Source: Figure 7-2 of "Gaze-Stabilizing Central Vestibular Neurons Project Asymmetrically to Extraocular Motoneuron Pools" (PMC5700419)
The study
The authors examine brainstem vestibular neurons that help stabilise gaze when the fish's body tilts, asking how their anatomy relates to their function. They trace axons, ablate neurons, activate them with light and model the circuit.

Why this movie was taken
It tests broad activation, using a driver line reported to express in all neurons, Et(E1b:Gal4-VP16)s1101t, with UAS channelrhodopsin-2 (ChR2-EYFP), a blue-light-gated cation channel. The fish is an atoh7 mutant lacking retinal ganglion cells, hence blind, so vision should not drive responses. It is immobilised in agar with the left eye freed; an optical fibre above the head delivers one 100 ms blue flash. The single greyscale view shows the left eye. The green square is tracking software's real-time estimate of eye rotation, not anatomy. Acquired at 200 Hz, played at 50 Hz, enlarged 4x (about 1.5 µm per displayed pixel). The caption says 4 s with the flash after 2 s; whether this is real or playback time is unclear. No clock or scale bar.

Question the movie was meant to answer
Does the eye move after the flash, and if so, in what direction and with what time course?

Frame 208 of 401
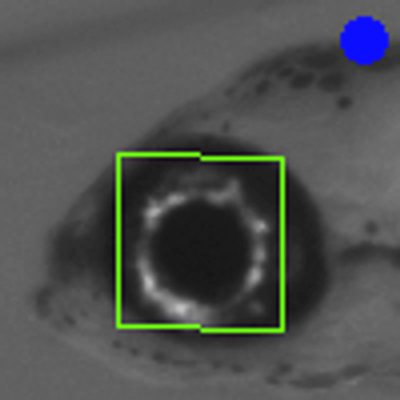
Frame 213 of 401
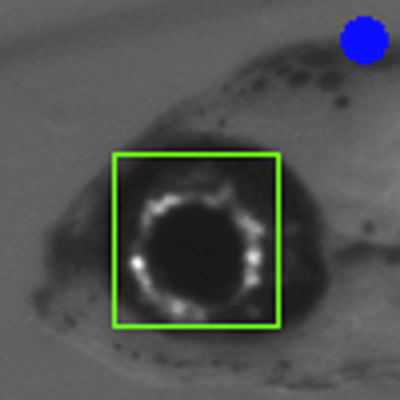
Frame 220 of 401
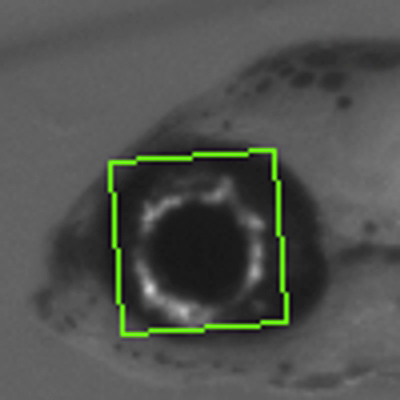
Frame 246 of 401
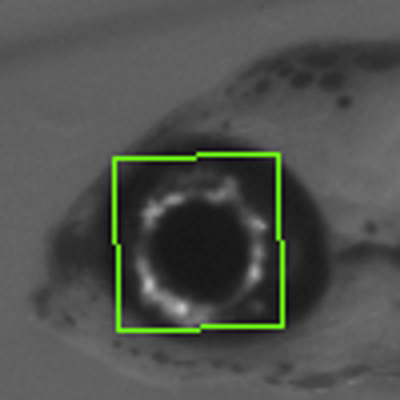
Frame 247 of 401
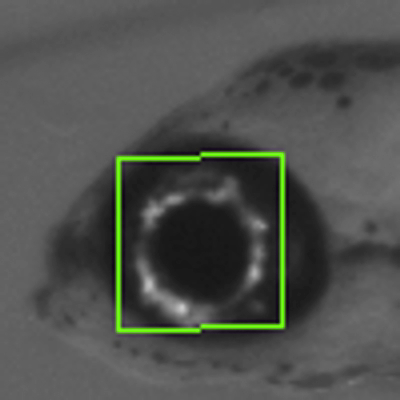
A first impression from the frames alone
Broad neuronal activation gives a directional, nose-down torsion instead of cancelling across opposing muscles. Seen: the iridophores turn together by nearly 6 degrees, with the front of the eye going down and the upper pole moving toward the snout. The tracker shows the same sense in frames 218-229. Known: this direction would compensate for a nose-up tilt. Simple balanced recruitment of all motor pools would predict little net torque. Inference: a built-in imbalance favours the eyes-down muscles. It could lie in vestibular neuron number, motoneuron excitability, muscle strength, expression or light reach. The direction therefore does not by itself identify vestibular neurons as the drivers.

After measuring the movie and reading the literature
Whole-brain light flash rolls fish eye downward
When nearly all neurons of a blind zebrafish larva are switched on by a blue flash, the left eye first jerks toward the nose and then rolls about 6 degrees in the eyes-down direction; the paper itself reports an eyes-down roll in all six such fish, but in this fish the roll is unusually large and its cause is untested.

A blind larva with channelrhodopsin in nearly all neurons receives one 100 ms blue flash. If all eye muscles were recruited equally, little net roll would be expected. The first reader saw a roll of nearly 6 degrees, front of the eye down, and inferred a built-in imbalance.

The roll is real, in the one flash of one fish shown. With the tracker's lines masked out, the iridophore ring stays still until frame 208 and moves at 209, nine frames after the flash marker. The first 25 ms do not fit the reader's account. The eye shifts nasally, its reflections change, and parts of the ring give conflicting angles, mostly in the opposite sense; the head twitches and the tracker box jumps to 26.5 degrees the wrong way. From frame 214 the ring turns counter-clockwise to 6.0 degrees at frames 224-226, just after the light goes off. There all sectors agree within 5.4-6.8 degrees. A nasal shift persists, so the peak is a compound movement. The roll falls to 1.8 degrees by frame 236. Known synthetic rotations were recovered exactly.

In the one comparable movie, a fish with channelrhodopsin in the vestibular line, the eye rolls the same way by 6.8 degrees, with every sector agreeing and no opposing first phase seen. The nasal jerk thus accompanies the broad activation here, though one fish of each kind cannot establish a rule.

The paper reports this finding. All six pan-neuronal fish rolled eyes-down; Figure 7C plots them and shows this fish as the outlier, peaking near 4 degrees against a median near 1. The legend explains the tracker failure. The movie is representative for direction, not size or shape. One mismatch remains: movement begins about 45 ms after the marker here, about 20 ms in the plot.

The cause is untested. The authors favour a vestibular population biased to eyes-down motoneurons: 23 of 27 traced axons reach nIV, and in the vestibular line activation suffices and ablation abolishes the response. I found no ablation, motoneuron-only, muscle or fibre-shift control in pan-neuronal fish. Against a simple cell-number account, a later study counts nose-up and nose-down projection neurons at about 1:1, and motoneuron pool sizes are too uncertain to exclude a downstream bias. I give a real eyes-down bias in these fish about 0.9, and vestibular projection bias as its main cause about 0.55. Nothing about the movement is new; where the bias sits is a fair but modest open question.

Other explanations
1) Motoneuron or muscle bias. For: motoneurons should also express; nothing in the movie separates it. Pool sizes are not well enough known to decide: PMC5116274 estimates about 47 SO and 55 combined IR/MR, against largest single-fish fills of 41 SR and 13 IO, which it calls likely underestimates for IO. Against: no direct evidence. About 0.2 as main cause. UNTESTED.
2) Uneven light or expression. Fibre above the ears, centred between the eyes, 1 mm above skin. Against: six of six fish agree. About 0.15. UNTESTED.
3) Horizontal or retracting movement in projection, or tracker failure: true for frames 209-213 (sectors disagree; box at 26.5 deg); rejected as the main content of the peak (sectors agree), about 0.05.
4) Head or body twitch: present at 208-213, too small at 224 to give 6 deg directly; about 0.03. A twitch-linked eye movement may add to the amplitude.
5) Vision: atoh7 blind background; ChR2-negative siblings silent, in the vestibular-line series only. About 0.02.

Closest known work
PMC5700419 (opened; the source): same fish, direction and net eyes-down conclusion. What differs: it does not discuss motoneuron or muscle bias as the cause of the pan-neuronal direction, in the passages read. PMC10089979 (opened in passages): same driver line, nose-up and nose-down projection neurons about 1:1; weakens a pure cell-number account, does not test pan-neuronal activation. PMC5116274 (opened in passages): motoneuron pool estimates; no activation. Left as new: nothing about the movement; only the unanswered question of where the bias sits.

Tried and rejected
Tracker artefact as source of the peak: rejected by green-masked registration and sector agreement. Direct head drift: rejected at the peak. Duplicate frames or a flash-light leak: none. Frames 209-213 as true eyes-up torsion: rejected, sectors disagree by about 6 deg and reflections change. Landmark matching touching the green box (lowR, parts of botspot) was unreliable and not used. Searches for other pan-neuronal light-evoked eye movements in zebrafish returned only the source paper as a direct match.

